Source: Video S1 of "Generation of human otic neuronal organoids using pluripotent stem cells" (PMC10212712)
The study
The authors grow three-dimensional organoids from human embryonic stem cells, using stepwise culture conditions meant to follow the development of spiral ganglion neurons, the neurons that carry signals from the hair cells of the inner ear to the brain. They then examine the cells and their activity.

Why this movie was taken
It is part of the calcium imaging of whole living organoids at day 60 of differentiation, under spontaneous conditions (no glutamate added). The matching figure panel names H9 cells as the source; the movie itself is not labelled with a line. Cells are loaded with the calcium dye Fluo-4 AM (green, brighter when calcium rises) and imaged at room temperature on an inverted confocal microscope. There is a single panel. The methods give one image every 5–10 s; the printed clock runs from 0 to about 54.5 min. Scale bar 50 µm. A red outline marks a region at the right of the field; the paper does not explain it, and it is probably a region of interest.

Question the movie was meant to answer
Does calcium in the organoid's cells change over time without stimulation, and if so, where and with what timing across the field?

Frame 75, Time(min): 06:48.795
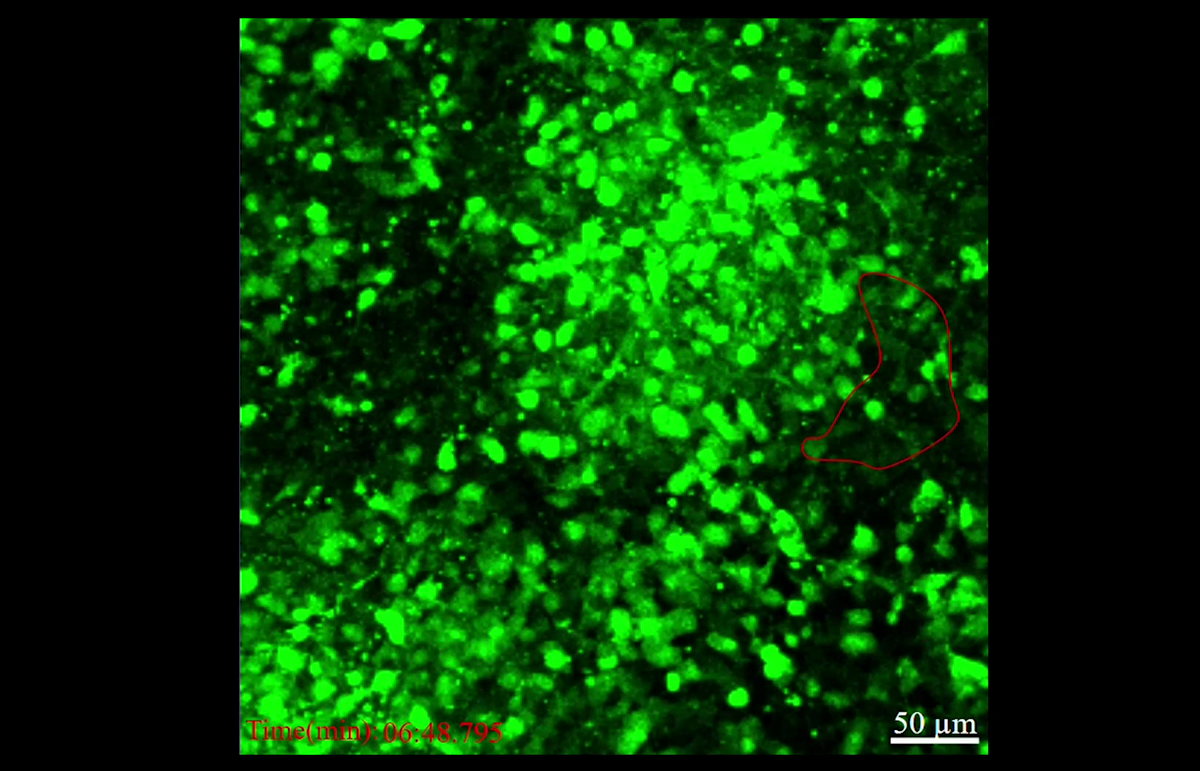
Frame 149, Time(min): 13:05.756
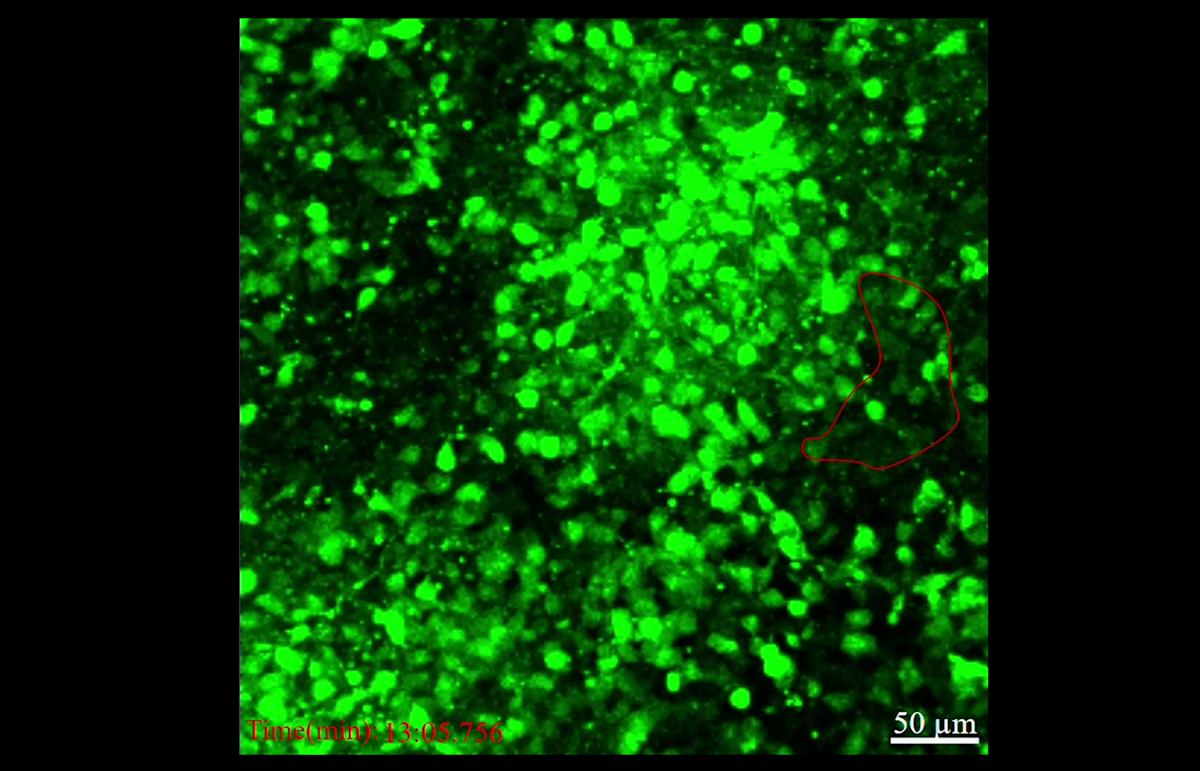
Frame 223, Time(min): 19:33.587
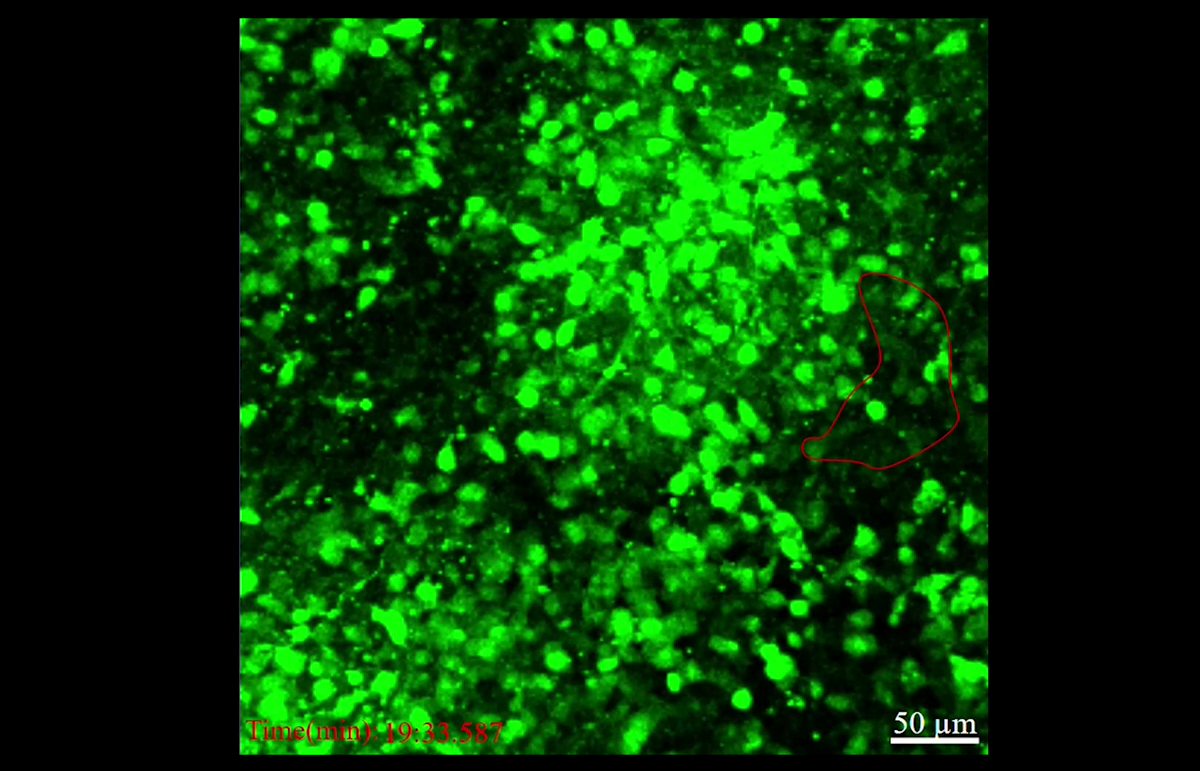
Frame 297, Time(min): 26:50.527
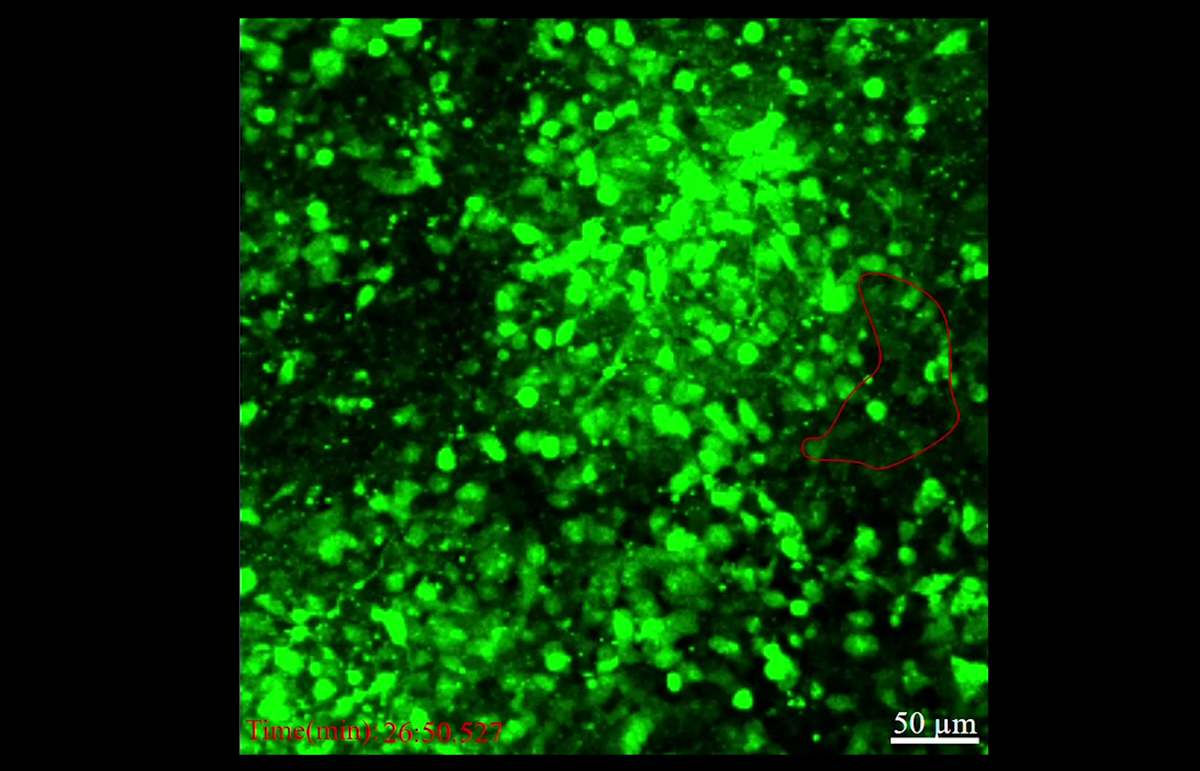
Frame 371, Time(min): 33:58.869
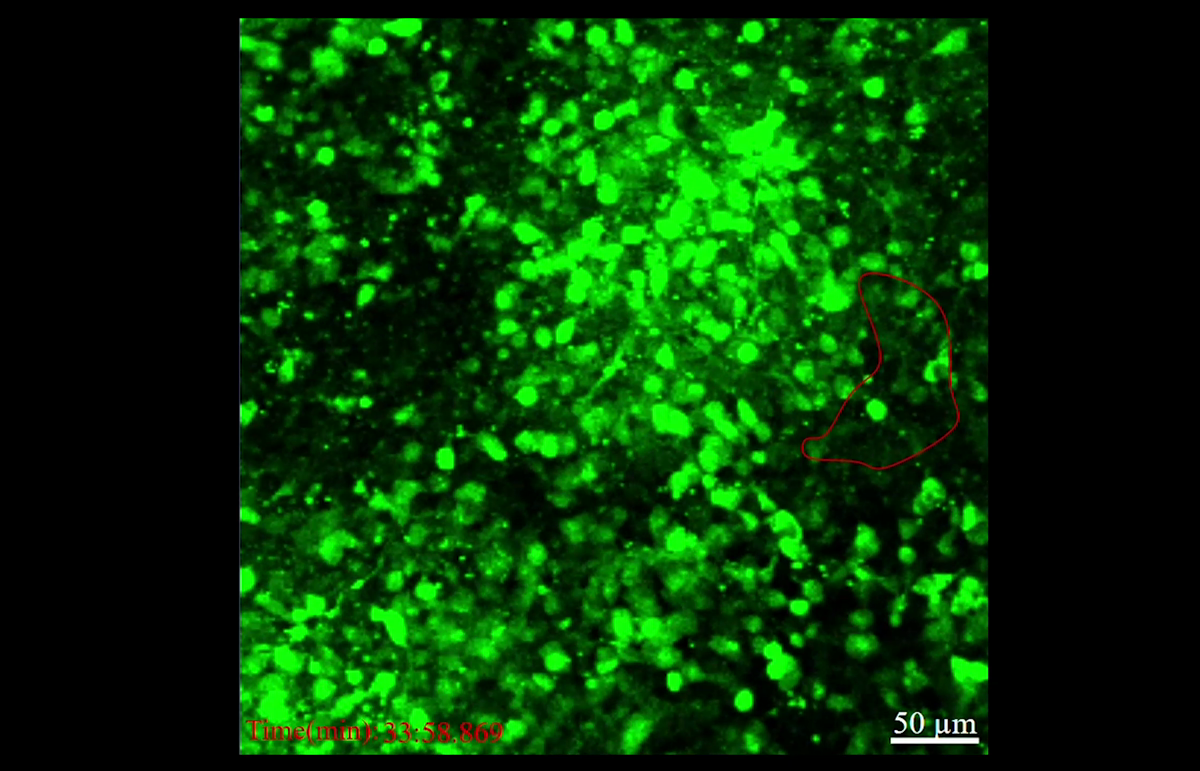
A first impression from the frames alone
One coordinated calcium event in more than a dozen cells, seen once in 54 minutes without stimulation. The cells are at baseline at 17:30, many are bright at 17:38, more have joined at the margins by 17:46, and nearly all have recovered by 18:28. The active patch spans about 95 by 130 µm, and the outline largely matches it. The background does not explain the outline. The later margins suggest spread between cells. In cochlear supporting cells, ATP, IP3 and gap junctions carry such waves, so glia-like or progenitor cells could do the same here. A shared synaptic burst among neurons also remains possible. The event is clear in the frames; its mechanism is a guess.

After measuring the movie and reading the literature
A published calcium burst probably spreads within its patch
One patch of a lab-grown inner-ear nerve organoid lit up once in 54 minutes; the authors published this as a synchronous network event, but 13 of the 33 bright spots measured lit up one image later, mostly towards the edge, so it probably spread.

Once in 54.5 minutes, a patch at the right of this organoid lights up and recovers. The first reader saw it correctly. One real image exists every 8.25 s, some shown twice. Nothing happens at 17:30; at 17:38 about 5,800 µm² is bright, at 17:46 about 6,800, and by 17:55 half of that. Of 33 responding spots, 19-20 meet the paper's own threshold at 17:46, and never more than one outside the event. The field does not shift, distant tissue stays flat, and a whole-movie scan finds no second event. It is real and local, but it is one event.

It is not new. Results 3.6 cites this movie for 'giant depolarizing potential-like' events, Figure 7D shows this very outline, and Figure S4b plots the spike region by region. The unexplained outline is the authors' own region.

What the paper leaves out is the timing. It calls the responses synchronous. Yet at 17:38, 7 of 14 spots beyond 45 µm are still silent, against 0 of 8 within 30 µm. The trend with distance keeps its sign at all 18 thresholds, after subtracting haze and with other centres, and survives correction for brightness and scan row. Late spots lie above and below the core, so row scanning cannot create it. Against this: all 59 candidate spots give only p 0.086; after haze subtraction 5 of 15 inner spots are late and 5 of 13 outer ones early; the brightening peaks at 50-60 µm and falls beyond. I put outward spread at about 0.75, without a proven single source.

What carries it is untested: no cell was identified and no blocker applied. Speed (at least about 5 µm/s) and decay resemble ATP and gap-junction waves in cultured astrocytes and cochlear supporting cells. But Figure 5I shows astrocyte and Schwann markers near zero at day 60, so the cells would have to be supporting or progenitor cells, which are present. I give a non-neuronal wave about 0.5. A neuronal burst, including one that recruits slowly, remains possible at about 0.35, and a leak from a damaged cell at about 0.12. GDP-like events in brain organoids were backed by drug tests; I found none here.

The two other movies contain no comparable event, but their fields are smaller and they are a weak test. The result is a caution about the word 'synchronous' for one published event, and modest. Faster imaging with tetrodotoxin and, separately, a purinergic or gap-junction blocker would decide it.

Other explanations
(1) Neuronal network burst, synchronous (the authors' reading) or slowly recruiting: about 0.35 together. For: many spots rise within one frame; the organoids spike on electrode arrays and are rich in neurites. Against strict synchrony: 7 of 14 outer spots silent for a whole 8.25 s frame. Nothing measured excludes slow neuronal recruitment.
(2) Leak from a damaged or dying cell, triggering neighbours without a regenerative wave: about 0.12. For: one event only, ex vivo, room temperature. Against: no bursting source cell identified; not specifically tested.
(3) Order created by raster delay or spot selection over a synchronous event: about 0.03 for raster alone; selection is a real concern (all 59 maxima p 0.086) but the trend holds at all 18 thresholds.
(4) Focus jump, light artefact or splice: <0.02.

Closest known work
Nearest: PMC10212712 (opened), the same event in the same movie, plotted as synchronous; what is left is only the later edge.
PMC7391775 (opened): GDP-like bursts in human brain organoids, with TTX-sensitive activity; same label, but drug tests support neurons there.
PMC5640625 (opened): mechanically triggered waves in cultured astrocytes, 22.6 and 9.3 µm/s, gap junctions and ATP; similar speed, but evoked, flat culture, larger radius.
PMC6077211 (opened): spontaneous ATP-driven waves in mouse cochlear supporting cells, about 12.5 s, 600 to >2,200 µm²; similar duration, smaller area, native tissue.
PMC12866767 (opened): later otic spheroids with synchronized activity; no wave in the passages read.
PMC8455828, PMC13402436: abstracts only.

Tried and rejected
All 59 maxima, weak and distant included: rho -0.23, p 0.086. The restriction to responding spots was made after that result, so p values are indicative; neighbouring spots are also not independent. An 18-threshold sweep, haze subtraction and alternative centres were then run and agree in sign. A fitted origin beats permutation (p 0.0025) but does not fix one source. First S2/S3 scan had an unequal physical window; repeated with a matched one and the main movie as positive control. Late and early spots compared by distance: one-sided p 0.02. Frames 203/204 treated as one time point.

